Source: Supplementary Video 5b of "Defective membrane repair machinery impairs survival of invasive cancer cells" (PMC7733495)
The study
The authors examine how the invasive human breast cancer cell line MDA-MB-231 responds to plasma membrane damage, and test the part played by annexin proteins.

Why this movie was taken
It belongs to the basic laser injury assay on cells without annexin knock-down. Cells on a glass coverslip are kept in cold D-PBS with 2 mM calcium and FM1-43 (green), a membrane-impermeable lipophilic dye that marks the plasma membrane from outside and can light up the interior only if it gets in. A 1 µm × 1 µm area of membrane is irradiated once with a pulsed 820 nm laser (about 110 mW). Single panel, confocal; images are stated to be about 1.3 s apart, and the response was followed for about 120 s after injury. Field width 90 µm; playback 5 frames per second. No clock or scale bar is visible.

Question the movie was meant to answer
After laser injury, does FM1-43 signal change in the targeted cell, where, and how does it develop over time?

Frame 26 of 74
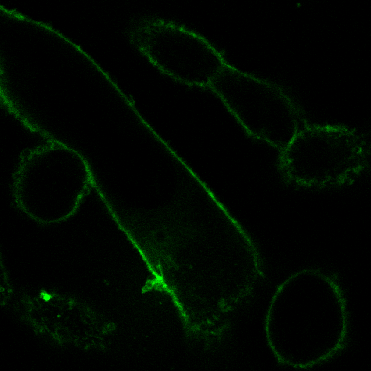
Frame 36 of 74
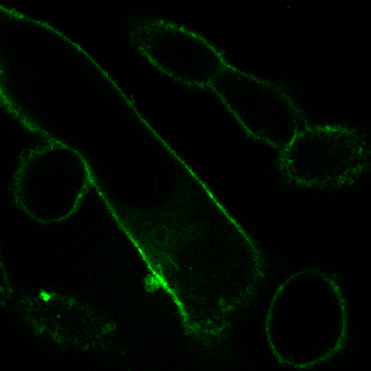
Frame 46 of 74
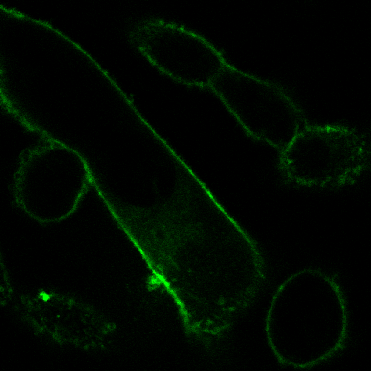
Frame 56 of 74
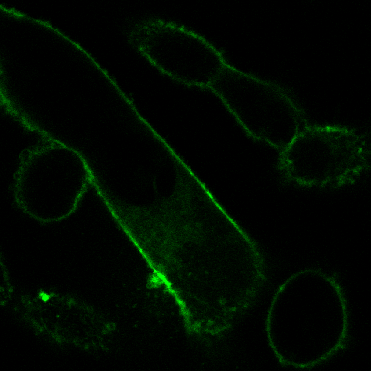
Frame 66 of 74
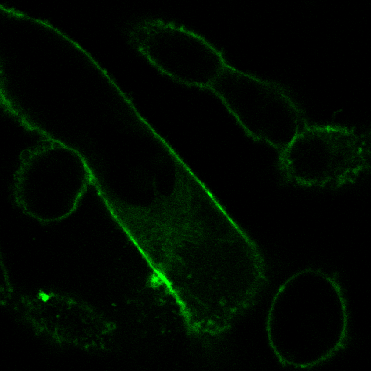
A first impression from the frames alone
Dye fills the nuclear-side cytoplasm preferentially and stops at a fairly sharp border before the blunt end, although the wound is close to the blunt end. Seen in frames: the haze fans from the wound toward the nucleus and across to the opposite flank, but a broad zone toward the blunt end stays much darker, with a visible edge from about frame 38 to the end. Free radial diffusion from the hole should fill both sides at similar distances. Inference: the border may mark an ER- and organelle-rich domain against an organelle-poor or actin-rich one. It could also be a calcium-induced cortical gel or a large dye-excluding body. FM1-43 may then be mapping endomembrane density rather than distance from the hole.

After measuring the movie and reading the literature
Wound dye favours the nuclear side, border stays
In one punctured breast cancer cell, the membrane dye that leaked in brightened the nuclear side two to three times more than equally near cytoplasm at the blunt end, along a border that did not advance, which suggests but does not prove that the dye shows where internal membranes lie rather than how far it has travelled.

No organelle marker, soluble dye or z-stack exists here, so the cause of this pattern is untested. The pattern itself is clear in 1 of 1 cell.

The cell was punctured by laser on one flank near its blunt end, in FM1-43, a dye that glows in membrane. The first reader saw the glow fill the nuclear side and stop before the blunt end. In three of three rings around the wound, split by geometry alone, the blunt side gained only 0.53, 0.41 and 0.36 of the nuclear side. The border did not advance: three of four bands stayed within 0.9 µm while the step grew at least fivefold, and the fourth drifted back toward the nucleus. Dye is not shut out of the dark zone, which fills from the first seconds and reaches half its final level no later than the bright side. Uniform diffusion in this outline would make the blunt end slightly brighter.

This argues against a moving front and a large excluding body. It fits two domains that differ in how much membrane they offer the dye. If so, the border should exist before wounding, and here the evidence is mixed. Central-band contrast is present in both pre-wound frames. A mask drawn only from those frames predicts the outcome in three of four rings, but the border is located correctly in only two of four bands. The correlation is absent near membranes and reaches 0.63 deep inside, a cut chosen afterwards. I lowered the probability to 65%. A thin or tilted blunt end is the main rival.

The second filmed cell repeats it in part: at 7-10 µm the tip side gained 61 and the nuclear side 168, and pre-wound brightness predicted later gain after removing distance (r 0.61-0.78), although its extreme tip is bright and part saturates.

The source paper prints this cell in Fig. 4a as "repair" and analyses whole-cell intensity. It reports lipid material far from the wound in AnxA6-deficient cells and links this to failed patch recruitment. Fig. 7d looks alike by eye, one image, untested. The image of Suppl. Fig. 6 could not be opened.

The nearest paper, PMC4942495, already states that the entering dye partitions into internal membranes; PMC10719157 says likewise for this cell line. What is left is a one-cell spatial demonstration, useful as a caution about reading location and size of this signal.

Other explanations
1. Thin or out-of-plane blunt end, about 20%. For: the end is a fuzzy grazing section; the pre-wound match is only partial. Against: sharp in-plane membrane flanks most of the dark zone; a slope should not give a 1-2 µm step. Needs a z-stack; not excluded.

2. Calcium-induced gel or barrier formed after the wound, about 7%. For: the pre-wound border is located in only 2 of 4 bands. Against: the dark side does not lag and the central-band contrast precedes the wound. Haze from the bright zone shares its time course and could mask a small lag.

3. Large dye-excluding body or second nucleus, about 4%. Against: it fills from the first seconds to about 13 while the nucleus ends near 4; outline open along the right flank.

4. Plain distance or moving front, about 2%. Against: matched distances and non-advancing border, model.

5. Display, drift or bleaching, about 2%. Against: interior far from saturation, smooth frame differences.

An actin-rich, organelle-excluding zone would be one cause of the leading reading; no actin label, untested.

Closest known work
Nearest: PMC4942495 (opened), same assay in cancer cell lines. It already states that dye entering the lesion 'partitions into internal membrane compartments, adding internal fluorescence signal'. Same: the mechanism. Left as new: the matched-distance asymmetry and non-advancing border, in 1 cell, with a partial second.

PMC10719157 (opened): MDA-MB-231, same assay; FM1-43 'fluoresces upon incorporation into intracellular membranes'. Same cell line and mechanism; no zone in the passages read.

PMC3914975 (opened): hair cells; cytosolic FM dye attaches to cytosolic leaflets of organelles. Entry by channels, not wounds.

PMC7409186 (opened): same group, myotubes; signal 'limited to an area close to the disruption site'; no border in the passages read.

PMC7733495: source, opened. PMC6538584: listing only, FM1-43 traffic toward ER in outer hair cells.

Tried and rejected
Against my reading: pre-wound versus final correlation near zero over all cytoplasm; pre-wound border misplaced in 2 of 4 bands; frames 1-2 mask fails in 1 of 4 rings; the fourth band's border shifts 1.3 µm; no texture difference; in the second cell raw pre-versus-gain correlation early on is only 0.09, becoming 0.61 after removing wound distance, so distance does matter early there. The central band and the deep-interior cut are post hoc. Otsu-mask ratios were replaced by a geometric split. Checks gave no result and were redone (30, 37). Whether this cell truly plateaus was not tested; interior signal still rises at the end.

